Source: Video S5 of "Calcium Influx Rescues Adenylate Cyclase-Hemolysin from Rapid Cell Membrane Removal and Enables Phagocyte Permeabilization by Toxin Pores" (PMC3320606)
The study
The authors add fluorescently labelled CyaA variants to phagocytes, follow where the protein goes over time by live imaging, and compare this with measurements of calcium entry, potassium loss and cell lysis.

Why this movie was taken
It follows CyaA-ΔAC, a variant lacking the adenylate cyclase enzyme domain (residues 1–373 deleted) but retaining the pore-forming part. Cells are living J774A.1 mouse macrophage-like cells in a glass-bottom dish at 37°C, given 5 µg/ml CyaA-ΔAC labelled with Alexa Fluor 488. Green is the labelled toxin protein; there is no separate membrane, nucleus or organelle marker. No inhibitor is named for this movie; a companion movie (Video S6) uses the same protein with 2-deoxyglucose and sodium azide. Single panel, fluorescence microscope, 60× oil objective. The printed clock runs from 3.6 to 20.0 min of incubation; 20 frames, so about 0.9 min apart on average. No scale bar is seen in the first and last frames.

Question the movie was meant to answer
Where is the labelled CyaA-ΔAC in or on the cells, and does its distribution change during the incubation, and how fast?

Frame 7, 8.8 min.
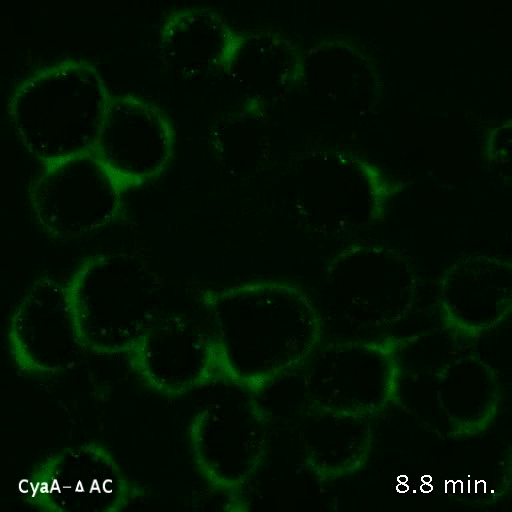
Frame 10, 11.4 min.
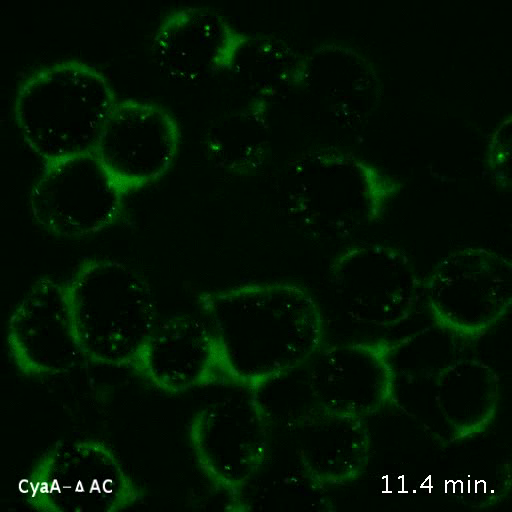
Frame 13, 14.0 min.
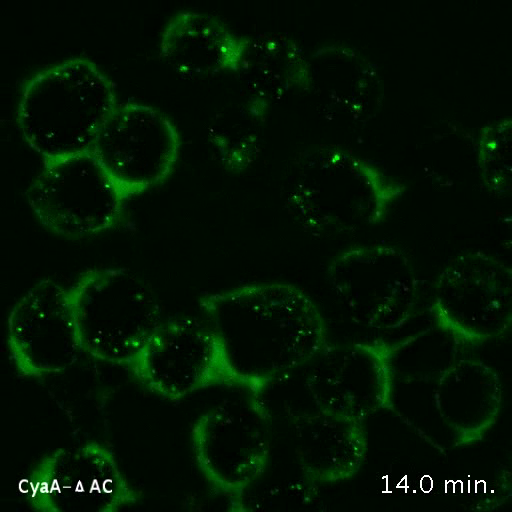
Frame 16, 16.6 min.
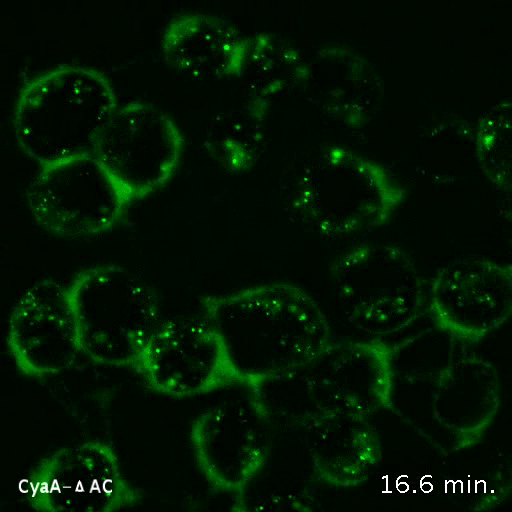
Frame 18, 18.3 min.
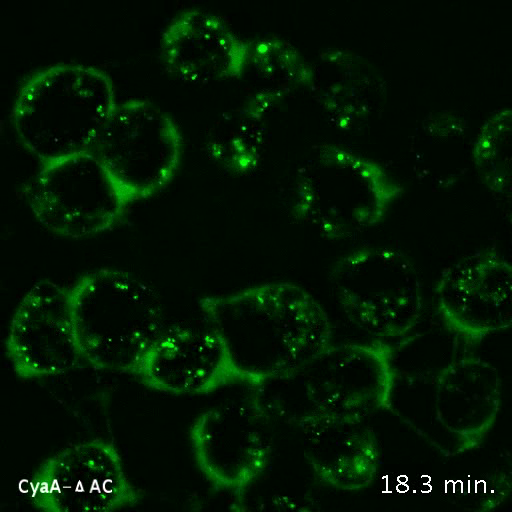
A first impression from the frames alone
The poorly internalising cell is also the rounded, fibre-tethered one: possibly a mitotic or de-adhering cell. Seen: this cell stays round, has a thin rim with one brighter crescent, is joined by straight thin processes that hold their position for minutes, and gains only faint specks while neighbours fill with puncta. Known from other cells: mitotic cells round up on retraction fibres and often show reduced endocytosis. Inference: cell-cycle state or adhesion state, rather than the amount of surface toxin, may set CyaA-ΔAC uptake. The earlier notes listed the fibres and the weak uptake separately; their coincidence in one cell is the new point. It is one cell only, and J774 cells are often round anyway.

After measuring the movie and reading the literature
One round macrophage takes up toxin late
One of 16 measured macrophages, a small round cell joined to its neighbours by thin threads, takes up labelled toxin later and less than the rest, but the reason is unknown and nothing shows that it is dividing or detaching.

The tests that would show a link between cell state and uptake (DNA dye, adhesion readout, fluid-phase tracer, z-stacks over many cells) cannot be run here. What follows rests on one cell of 16 in one movie.

CyaA-ΔAC first coats the macrophages, then appears in bright internal dots. The first reader singled out a round cell tied to neighbours by straight threads that hardly fills, and suggested that it is mitotic or letting go.

The low uptake is seen. This cell has the lowest dot signal of the 16 (0.33 against 0.82-5.37) at all three interior margins, and the fewest bright dots at each time tested. It is late, not absent: dots gather beneath its upper-left edge from about 17 min. By simple count it is less extreme, and cell B in the trio matches it in dot density and per rim signal.

I first thought that it was low because small and thinly coated. That did not hold. Among the 15 others dot signal does not rise with rim strength or size; the three cells with weaker rims all fill better, and one of equal size is the brightest of all. The cause is therefore unknown.

The threads are seen, but do not mark this cell out. Both neighbours at their other ends are also joined to each other and hold 17 and 23 dots. Roundness does not mark it out either: 12 of the other 15 were outlined as nearly circular. The threads mostly hold, though the diagonal one shifts by a few pixels.

Mitosis is not shown. The outline ties for smallest, the edges stay put once visible and no furrow forms. Loss of adhesion is untested.

Other movies give no repeat in five, and mixed weak hints. In Video S4 a cell divides; its larger product has ordinary bead density, its smaller one is low in red only. In Video S2 one rounded cell is low, the other typical. Different proteins and few cells make these poor tests.

The paper plots mean endosomes per cell with SD bars over 20-40 cells and appears to crop this field beside the target. I found no mention of cell state in the passages read. Mitotic arrest of clathrin uptake is already reported, and disputed.

I judge this most likely to be cell-to-cell spread of unknown cause, with focal plane and compression as the main rival.

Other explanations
1. Focal plane and compression, about 0.25. FOR: one plane; dim cell; block artefacts in a check. AGAINST: its rim is sharp while its interior is dark; dim cells F, M and Q still show dots; neighbour N fills in the same frames. No z-stack.

2. De-adhering or loosely attached cell, about 0.12. FOR: round, threads. AGAINST: edges fixed for 12 min; roundness common; both thread-sharing neighbours fill. No adhesion readout.

3. Early mitotic cell, about 0.08. FOR: round, threads, low uptake, and clathrin uptake is reported to stop in early mitosis (PMC3924242). AGAINST: outline tied for smallest of 16 where a large cell is expected (established knowledge); no furrow or shape change; threads end on neighbouring cells; the paper attributes this protein to macropinocytosis. No chromatin marker.

4. Recent daughter of O, with the bead near x 415 as midbody, about 0.05. FOR: small, bead on a straight bridge. AGAINST: O fills; several threads; no division seen.

Remaining about 0.05: injured or otherwise different cell, untested.

Nanotubes, bridges and retraction fibres cannot be told apart without actin or z information.

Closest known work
PMC3924242 (opened, passages): nearest for the idea. Clathrin uptake stops in early mitosis because actin is held in the rounded cortex, and resumes in late anaphase. Same proposal; differs in route, cell type and in having mitosis identified. It cites Tacheva-Grigorova 2013, whose title says that clathrin uptake persists in mitosis (not opened).

PMC3320606 (source; opened, passages): same cells and protein; spread only as SD.

PMC6315415 and PMC6222982 (abstract openings only): mitotic EGFR endocytosis; nanotubes in macrophages.

Left as new: only that one tethered round cell is a low outlier here. Four searches on macropinocytosis in mitosis or single-cell variability gave no direct match.

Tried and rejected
1. Low uptake because small and weakly coated: my earlier reading, not supported across the 15 other cells.
2. Retraction during f5-8 leaving threads: the dark void falls 4598 to 2909 at f6-7, but the left rim appears in place near x 434-441 and stays. Before f5 it is below detection, so earlier retraction is not excluded.
3. Darkness between threads as a thin cell sheet: gap 8.1, open centre 9.5, other outside areas 8.2; inconclusive.
4. S4 dividing cell, beads per 100 px perimeter: green 12.2 (larger) and 10.8 (smaller) against 10.3-15.7 in ten others; red 12.7 and 6.8 against 11.2-15.1. The small product's low red value leans towards the first reader's idea, though it abuts bright furrow signal.
5. S2 rounded cells at f20: 15 and 6 dots (4.1 and 1.2 per 1000 px) against 1.8-5.6 per 1000 px in six others. The second is lowest, again leaning towards the idea; ROIs rough, illumination uneven.

